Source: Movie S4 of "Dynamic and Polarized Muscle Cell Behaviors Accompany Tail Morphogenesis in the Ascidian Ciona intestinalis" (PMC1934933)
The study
The authors image living Ciona embryos to follow muscle cells while the tail extends, in wild type and in embryos with perturbed muscle development. To perturb it, they electroporate one-cell embryos with sna>Bix, which uses the snail promoter to misexpress the Xenopus homeodomain transcription factor Bix1 in muscle precursors.

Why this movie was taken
It compares whole animals of the two groups side by side. It is a wide-field greyscale time-lapse at late tailbud or larval stage (the caption leaves the stage open); no fluorescent marker is stated. Labels in the frame place two sna>Bix animals on the left and two wild-type (WT) animals on the right. Each has a trunk and a tail. The printed clock runs from 2:19:41 to 2:23:51 PM, about 250 s over 150 frames (about 1.7 s per frame on average); the label reads 10x replay. Scale bar 500 µm.

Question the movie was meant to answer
Do sna>Bix and wild-type animals differ in movement over the same period, and if so, how?

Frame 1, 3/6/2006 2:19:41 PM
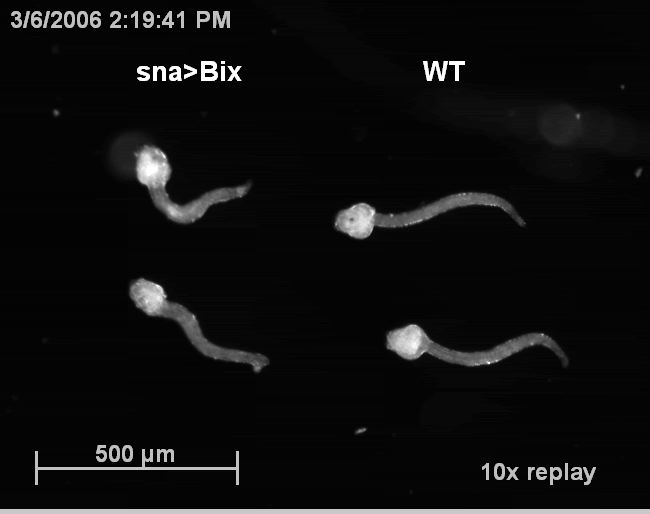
The ascidian tail is a simple motor: a notochord rod stiffens the axis, and a band of large, mononucleate muscle cells lies along each flank, with the nerve cord dorsal to the notochord and epidermis around everything. From other work, Ciona has 18 muscle cells per side, joined by gap junctions; motor neurons act on the anterior cells at the trunk-tail border and contraction spreads back along the band (PMC5140270). Shortening one flank bends the stiff rod toward that side, and alternating sides makes the tail beat. The experiment asks what is left of this motor when Bix1 is misexpressed in muscle precursors, presumably diverting or impairing their differentiation.

All four animals have already built a trunk and an extended tail, so perturbed precursors did not abolish elongation. The sna>Bix tails are nevertheless shorter, roughly 305 to 335 µm along their curve against about 430 µm in wild type. They are also wider in the half nearest the trunk, about 40 to 50 µm against an even 35 µm, and they look kinked, with irregular tips. The wild-type tails taper smoothly along S-shaped curves, and one trunk has a dark spot, probably a sensory pigment cell. A single frame cannot tell whether any bend is active contraction or fixed shape: a held curve would suggest built-in form, whereas rapid changes of curvature would reveal working muscle.

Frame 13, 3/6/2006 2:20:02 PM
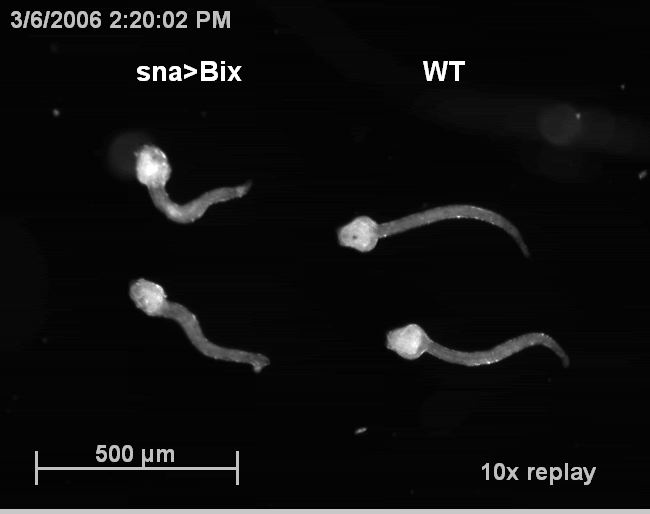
The upper wild-type animal is slowly changing posture, but it is not beating its tail. Over about 20 s its S-curve opens into a single arch as the trunk swings and shifts by less than its own width. The change runs steadily in one direction, whereas in other work ascidian tail flicks take a fraction of a second and reverse.

Two explanations remain. The flank muscle may be slowly changing its tone, letting the stiff notochord settle into a new curve. The animal may instead be rolling about its long axis: the pigment spot moves off-centre in the trunk and the bright specks along the tail shift away from its edge, so a tail curved in three dimensions would show a different outline. I favour roll as at least part of it.

The other wild-type animal and both sna>Bix animals hold their shapes, so stillness does not yet separate the groups. With about 1.7 s between frames, a brief twitch could also be missed.

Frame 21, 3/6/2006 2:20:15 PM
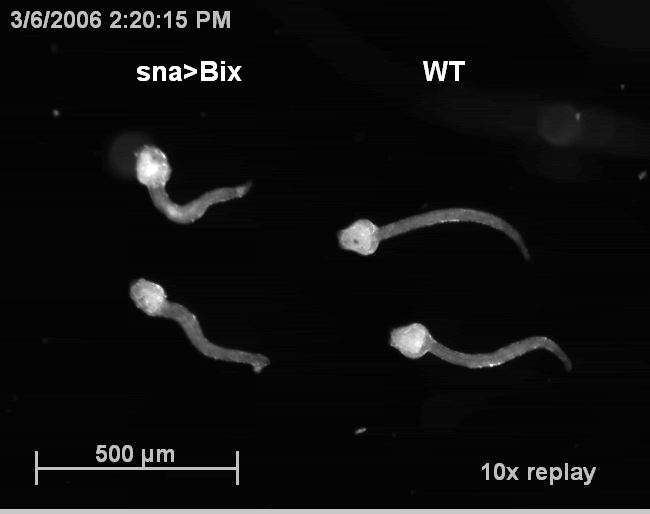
The lower wild-type animal twitches, the first clear evidence in this movie of working tail muscle. At 2:20:08 its trunk tilts and the distance from trunk to tail tip shortens as the bend near the tip sharpens into a hook. By 2:20:10 the tail has nearly regained its earlier S-curve, leaving the animal displaced by only about 10 µm. A change that appears and reverses within about 3 s fits a brief contraction of flank muscle, unlike the slow drift seen before. The near-complete return suggests that the S-curve is this tail's resting form, probably restored by the elastic notochord and its sheath once the muscle relaxes. One sampled posture cannot show which flank fired, whether there were several beats, or whether motor neurons or the muscle itself triggered it.

The upper wild-type animal only settles a little further. Both sna>Bix animals keep their shape, but one twitch in one wild-type animal is too little to call a group difference.

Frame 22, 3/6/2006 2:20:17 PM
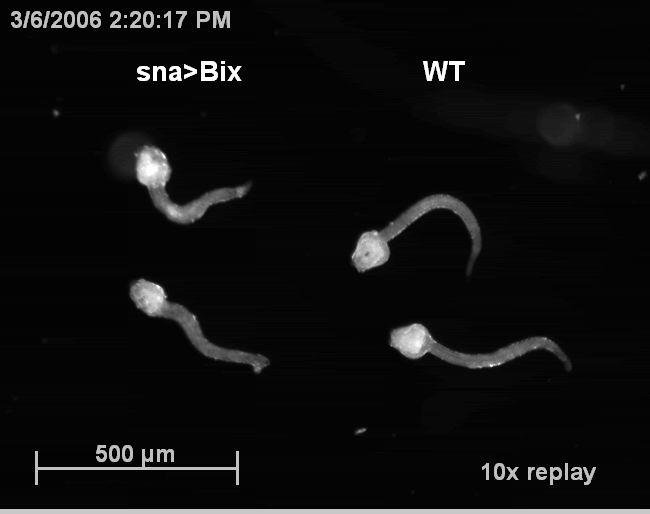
The upper wild-type animal now contracts its tail muscle strongly, so both wild-type animals have shown a working motor. Within about 2 s its shallow arch tightens into a hook, and the straight distance from tail base to tip falls from roughly 375 to 225 µm. The muscle band on the concave flank has probably shortened while the notochord resisted compression, turning shortening into bending. The bend concentrates in the middle of the tail, while the part near the trunk stays fairly straight.

The trunk and tip swing inward as the mid-tail moves outward, as expected when a free body bends itself; a current would tend to carry all parts together. Specks still line the concave edge and the pigment spot remains visible in the trunk, so roll explains little this time. Whether this posture is a held contraction or one phase of a beat is unresolved.

Both sna>Bix animals remain still, strengthening the contrast, but over a short period.

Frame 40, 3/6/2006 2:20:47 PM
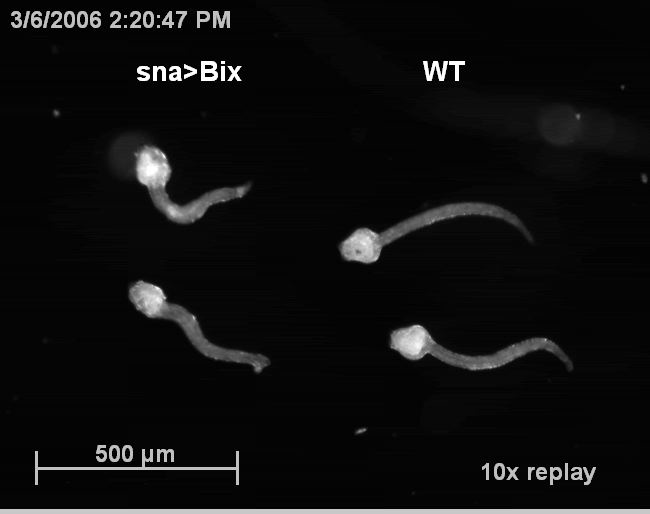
The upper wild-type animal relaxes its hook and then swings past its resting curve the other way before it settles. By 2:20:18 the hook has opened and the tail is almost back to its arch, so the strong bend was a contraction lasting under about 3 s. By 2:20:20 the tail has gone further: the part next to the trunk curves the opposite way, making a shallow S, and the tip lies about 40 µm further out than a frame earlier.

Elastic recoil of the notochord and its sheath could restore the arch but would not readily carry a slow, damped tail this far beyond it. Muscle on the opposite flank has probably contracted about 3 s after the first. The pigment spot moves back toward the trunk's centre at the same moment, so roll contributes too. The S then eases into the arch, the tip moving back about 50 µm, mostly within 5 s, and holds almost still until 2:20:47.

The lower wild-type animal also keeps its S-curve, so wild-type activity comes in sporadic bouts with at least 20 s of apparent quiet. Both sna>Bix animals keep their shape; the lower one's trunk merely creeps by about 4 µm with no change of bend. During this shared rest their stillness adds little to the contrast.

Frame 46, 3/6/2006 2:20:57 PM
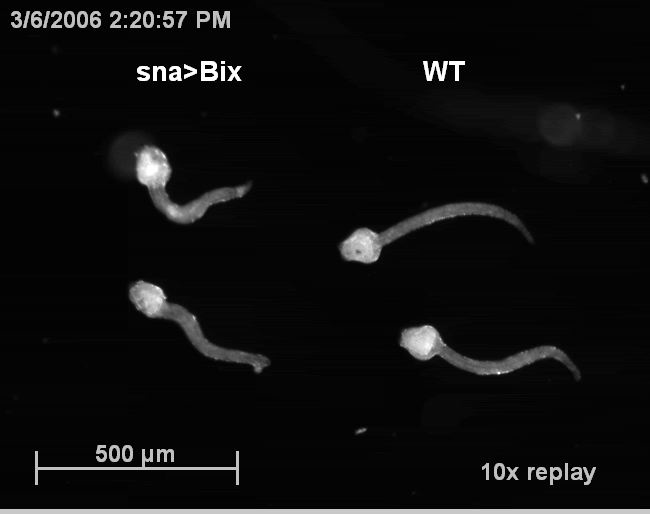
The lower wild-type animal probably flicks its tail again, but the beat falls between two sampled moments and only its result is visible. Between 2:20:52 and 2:20:54 the animal moves about 25 µm, trunk shifting toward the tail side and tail tip swinging slightly sideways, then stays put. Its neighbours and nearby debris do not move, which argues against a current. The same S-curve returns, supporting the idea that this is the tail's resting form. Specks along the convex edge near mid-tail brighten at the same moment, so the body probably also rolled slightly.

The shift is not trunk-first, so this looks like an isolated flick rather than sustained swimming, which would need repeated alternation of the two muscle bands. It comes about 45 s after this animal's earlier twitch, while the upper wild-type animal stays at rest, suggesting that each animal triggers its own bouts. Both sna>Bix animals again hold their shape and position, modestly strengthening the contrast.

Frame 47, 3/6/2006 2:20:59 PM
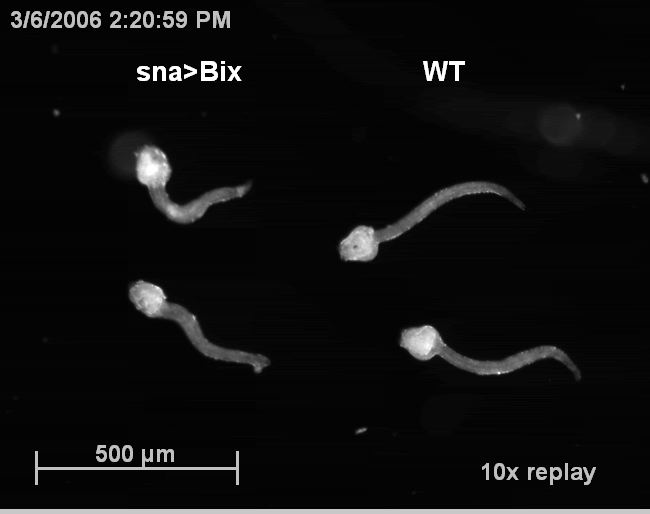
The upper wild-type animal moves its tail abruptly after about 35 s of rest. The motion runs opposite to its earlier hook and repeats the opening that followed it at 2:20:20, about 39 s ago. Within about 2 s the single arch becomes a shallow S: the tail next to the trunk now curves the opposite way, the distal arch persists, and the tip swings about 80 µm sideways. The straight distance from tail base to tip stays near 370 µm, so the tail redistributes its curvature without curling up. Muscle on the flank opposite the hook has probably shortened near the tail base.

A flick that rolled the animal fits too, and some roll is likely: the pigment spot returns toward the trunk's centre and specks now line the opposite edge of the mid-tail. The shape also resembles this animal's starting S-curve, so the arch may partly be a rolled view of a similar resting form. The next frames should show whether the S persists.

The lower wild-type and both sna>Bix animals stay still, so this bout, too, belongs to one animal alone.

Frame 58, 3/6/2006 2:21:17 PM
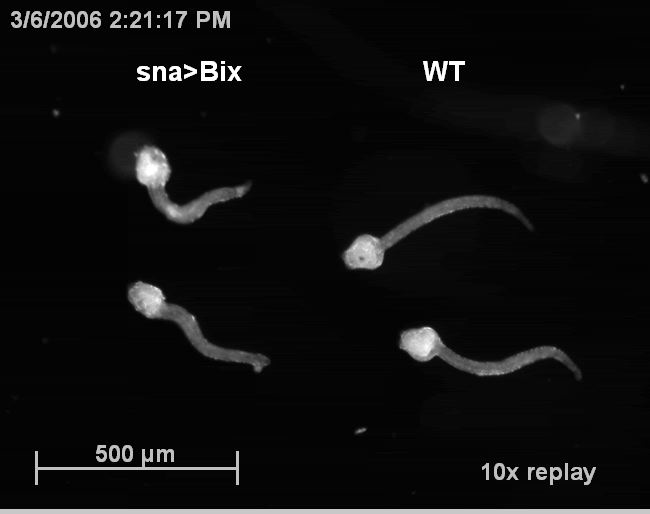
The upper wild-type animal does not hold its S-curve. Over about 10 s the reversed bend near the trunk fades and the tail eases back into a single arch, fastest in the first few seconds and almost still after 2:21:09. This decelerating, one-way course fits passive settling better than another muscle beat. The pigment spot drifts from the centre of the trunk toward its edge and the specks along the tail fade or shift, while the straight distance from tail base to tip stays near 375 µm. I therefore favour a three-dimensionally curved animal rolling slowly back to a stable side after its flick tipped it over; viscoelastic recoil or fading muscle tone could contribute.

The same S-to-arch change opened the movie, so that early drift was probably recovery from an unseen flick. The arch, not the S, now looks like this animal's usual resting view.

The lower wild-type and both sna>Bix animals keep their postures, so this quiet interval adds little to the comparison.

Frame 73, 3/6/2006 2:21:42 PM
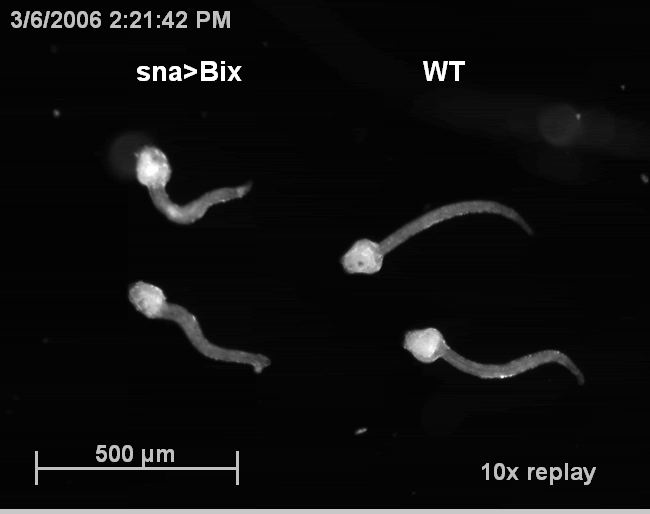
Both wild-type animals flick again, so weakly that the bends themselves are slight or missed. At 2:21:30 the upper one's arch opens by about 7°, its trunk shifting about 10 µm one way and its tip about 15 µm the other, and over roughly 5 s it settles back to nearly the same arch. That is the direction of its 2:20:59 flick, 31 s earlier, so a small contraction of the flank opposite the hook fits best; the pigment spot hardly moves, so roll explains little. Between 2:21:37 and 2:21:39 the lower one shifts about 10 µm and the specks on its convex edge brighten, as after its previous flick. A brief contraction that relaxed before the exposure fits best, though a small slip or roll is possible; debris stays put, against a current.

The lower animal's events are now about 45 s apart twice, hinting at a slow intrinsic rhythm. The two animals have acted within roughly 10 s of each other three times, so my earlier suggestion of separately triggered bouts is less secure: a shared stimulus is possible.

Both sna>Bix animals stay still through this third cluster, which strengthens the contrast.

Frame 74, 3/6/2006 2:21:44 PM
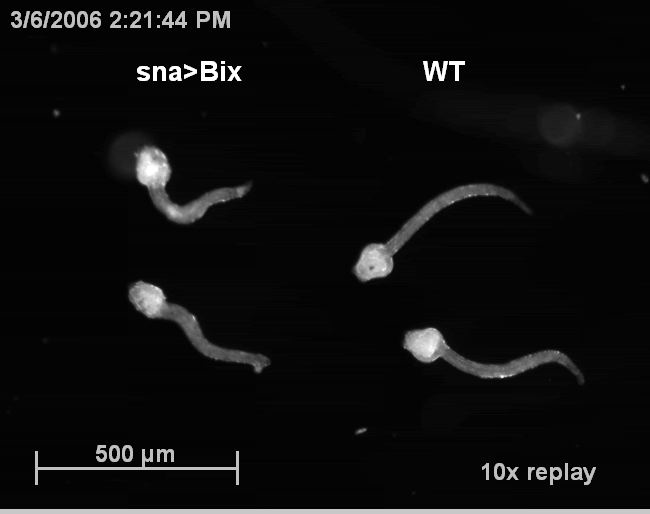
The upper wild-type animal flicks again, more strongly than about 14 s earlier and in the other direction, and this time the flick turns the whole animal. Within about 2 s its trunk shifts some 30 µm toward the tail while mid-tail and tip swing 40 to 50 µm the other way, tilting the axis by about 8° and the trunk somewhat more. The arch deepens by about 10° and the tail base-to-tip distance falls slightly, to about 360 µm, as in a weak version of its first hook. The muscle on the concave flank has probably contracted and largely relaxed between exposures, although a weak ongoing bend is possible. An uneven bend and recovery could leave such a net turn; a current would not readily move trunk and tail in opposite directions while the neighbours stay put. The pigment spot shifts slightly toward the trunk's centre, so the body also rolled a little.

Taken together this animal's bouts look irregular, from 3 to about 39 s apart. The openings at 2:20:20, 2:20:59 and 2:21:30 are more evenly spaced, however, so each flank may have its own timing. Both sna>Bix animals remain still.

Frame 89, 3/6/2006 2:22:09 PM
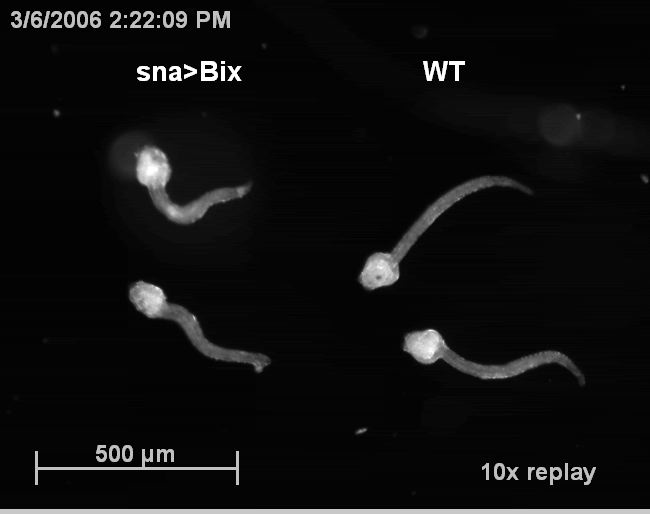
The upper wild-type animal flicks again after about 20 s of near-stillness, this time opening its arch. By 2:22:06 the tail tip has swung about 55 µm outward while the trunk moves some 15 µm the other way, again arguing for self-bending over a current. By 2:22:09 the tip has fallen back roughly 25 µm and the arch has deepened again. Muscle on the convex flank has probably shortened against the resting curve, with the notochord restoring the bend on relaxation; slow roll could contribute. This is the direction of the flicks at 2:20:20, 2:20:59 and 2:21:30, and it comes about 36 s after the last of them, whereas the flick at 2:21:44 went the other way.

The axis turns by about 10° and keeps about 7° of it, in the same sense as after the opposite flick at 2:21:44. Bends to either side therefore add to one turn instead of cancelling, probably because bending and recovery do not retrace each other, and the animal reorients without travelling far.

The lower wild-type animal stays at rest. Both sna>Bix animals remain still through this further wild-type flick; a brief glow around the upper one at 2:22:09 is a change in background light, not movement.

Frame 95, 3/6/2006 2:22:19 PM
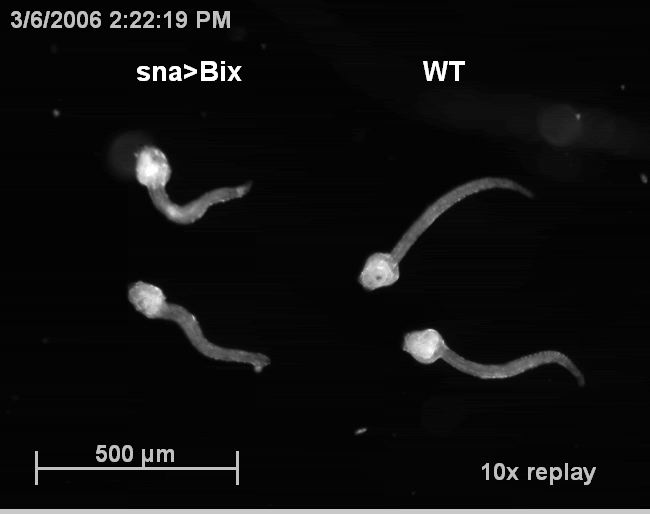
All four animals rest through these 10 s, with no contraction visible in either group. The upper wild-type animal stays in its single arch and its tail tip shifts by no more than about 5 µm, so recovery from its last flick was essentially complete by 2:22:09. Its pigment spot also stays put in the trunk, so it is no longer rolling noticeably. An arch that holds this steadily fits a passive resting shape set by the notochord and its sheath, though steady muscle tone cannot be excluded.

The lower wild-type animal keeps its S-curve. If its tentative 45 s rhythm is real, its next flick is due at about 2:22:22, so this quiet does not yet test it.

Both sna>Bix animals keep their kinked tails unchanged, as they have for over two and a half minutes. Because wild type is quiet too, this interval adds little to the contrast, and stillness alone cannot tell muscle that fails to contract from muscle that is not being driven.

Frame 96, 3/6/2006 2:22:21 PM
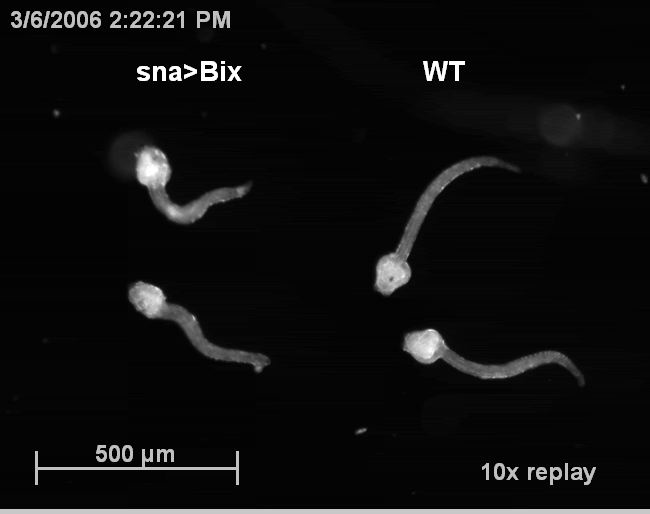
The upper wild-type animal flicks again, about 15 to 20 s after its last bout, and the flick turns the whole animal. Within about 2 s its trunk moves some 30 µm toward the concave side while its tail tip swings about 75 µm outward, rotating the axis by about 12°. The arch stays about as deep, or slightly deeper, and the tail base-to-tip distance falls only from about 380 to 360 µm. The muscle has probably contracted and largely relaxed between exposures, its uneven stroke and recovery leaving a net turn; a weak ongoing bend on the concave flank is also possible. Trunk and tip move in opposite directions while the neighbours stay put, which rules against a current.

Specks brighten along the concave edge of the tail and the trunk outline changes, so the body probably rolled slightly too.

The lower wild-type animal has not yet flicked, leaving its tentative 45 s rhythm open. Both sna>Bix animals again stay still.

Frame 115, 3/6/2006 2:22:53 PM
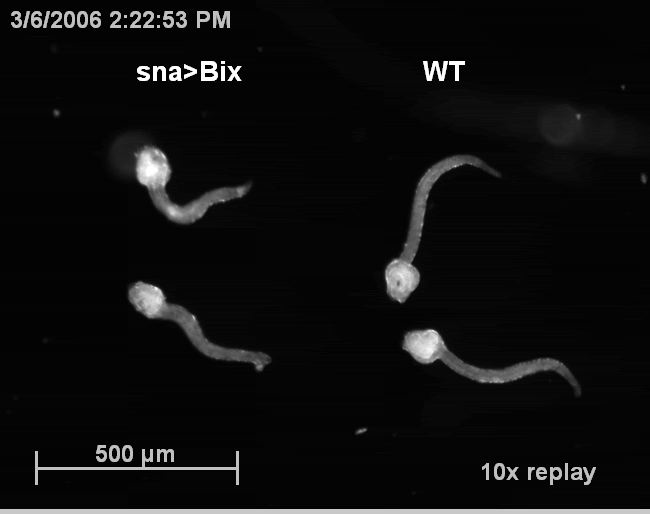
The upper wild-type animal's muscle drives two strong bends in opposite directions about 5 s apart. The arch left by its last flick loosens by about 25 µm at the tip, then holds from 2:22:26 to 2:22:46. At 2:22:48 the tail suddenly opens into a straighter, shallow S, its tip swinging some 65 µm outward and the part next to the trunk reversing its curve. At 2:22:53 the distal half hooks the other way, pulling the tip about 65 µm inward and cutting the tail base-to-tip distance from about 370 to 310 µm. One flank and then the other has probably contracted, though the trunk also rotates, so roll could explain part of the S. The opening comes 42 s after the last opening and the hook 32 s after the last deepening. In other work the left and right MN2 motor neurons of tailbud embryos each fire about every 40 s, initially independently, and flick the tail to their own side (PMC9880257); that would fit, but no neuron is imaged here.

The lower wild-type animal flicks at 2:22:23: its trunk tilts, its distal bend sharpens and its base-to-tip distance dips from about 355 to 340 µm, recovering within 2 s. This matches the predicted 45 s rhythm, now three intervals long. Its quiet during the upper animal's two bends weakens the shared-stimulus idea.

Both sna>Bix animals remain still, strengthening the contrast without showing whether muscle or its drive is defective.

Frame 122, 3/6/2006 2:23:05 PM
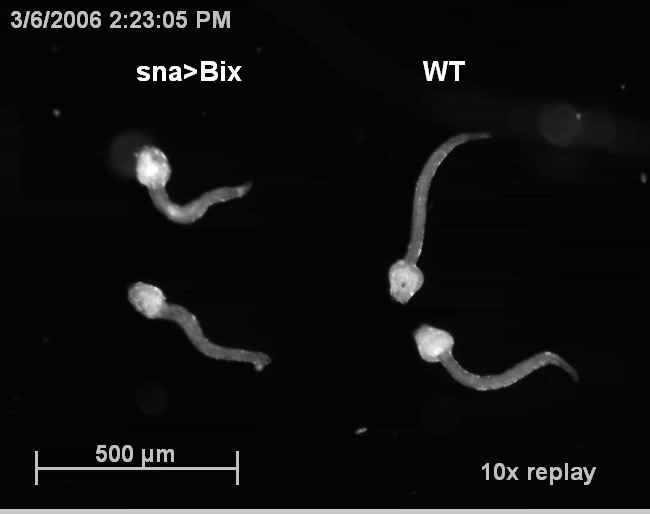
The lower wild-type animal contracts its tail muscle between 2:23:03 and 2:23:05, this time with the bend itself visible. The curve next to the trunk deepens, the trunk tilts and moves about 25 µm, and the tail base-to-tip distance falls from roughly 360 to 330 µm. Muscle on the concave flank near the tail base has probably shortened, though a lasting roll is possible. The bout comes about 40 s after the last, so four intervals now fall near 40 to 47 s, supporting a loose intrinsic rhythm.

The upper animal rests meanwhile, weakening the shared-stimulus idea further. Its hook had opened by 2:22:55, restoring about 370 µm from tail base to tip, which confirms a brief contraction. It then holds a shallow S for 10 s with the pigment spot near the trunk's centre, so my view of the arch as its one stable posture was too narrow.

Both sna>Bix animals remain still.

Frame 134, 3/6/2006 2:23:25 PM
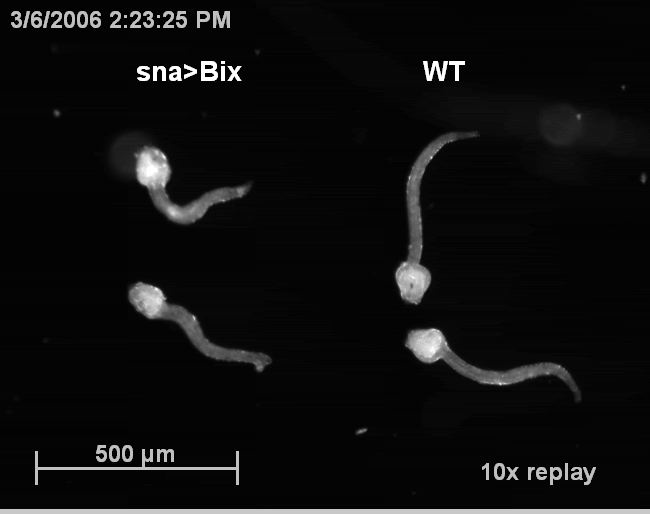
The lower wild-type animal relaxes quickly and then rests. By 2:23:06 the deep curve near the trunk has opened, the trunk has largely swung back, and the tail base-to-tip distance has recovered from about 330 to 350 µm. This was therefore a contraction lasting under about 4 s rather than a lasting roll, and the notochord's elasticity has probably restored the usual S-curve, although opposite-flank shortening could have helped.

The upper animal holds its shallow S until 2:23:23, then flicks again, 32 s after its last hook and in the same direction. By 2:23:25 its trunk has moved some 20 µm toward the concave side while mid-tail and tip have shifted 20 to 30 µm the other way. The arch deepens by about 10° in mid-tail and the base-to-tip distance falls only slightly, to about 355 µm, so this is a weak bend or the aftermath of a stronger unseen one. The slight reversed bend next to the trunk persists. The pigment spot stays near the trunk's centre, so roll explains little.

Both sna>Bix animals again keep their kinked shapes and positions.

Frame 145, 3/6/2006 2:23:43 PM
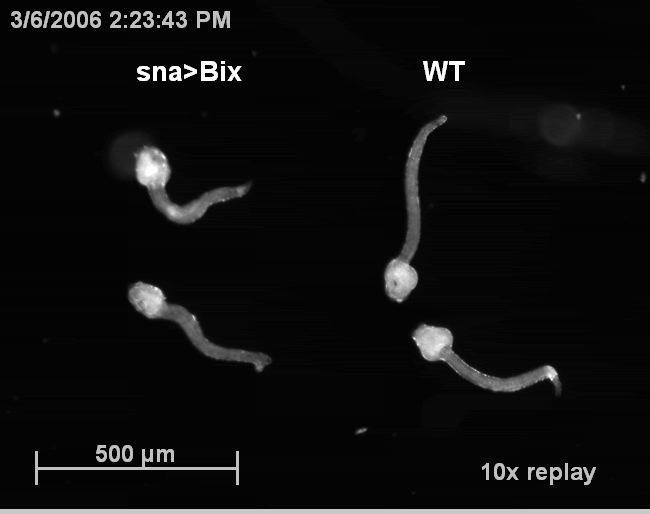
The lower wild-type animal contracts its tail muscle between 2:23:41 and 2:23:43, now mainly in the distal tail. The bend near the tip sharpens into a hook, as in its first twitch, and the tail base-to-tip distance falls from about 355 to 290 µm while the trunk shifts slightly toward the tail. Its previous bout bent the tail near the trunk, so the strongest curvature can apparently fall at different levels. Roll may exaggerate the hook. This bout follows the last by 38 s; the five intervals, about 46, 45, 44, 42 and 38 s, look like a steady rhythm that is slowly quickening.

The upper animal relaxes its arch by 2:23:26 and then opens it abruptly at 2:23:28, its tip swinging about 100 µm outward in one step and falling back some 20 µm by 2:23:30 into a shallow S that holds. The tail passes well beyond the S it held before the 2:23:25 bend, so opposite-flank shortening is likelier than recoil alone. It follows the previous opening by 40 s. The pigment spot shifts off-centre as well, so a roll onto a new side probably helps the new shape to last.

Both sna>Bix animals remain still.

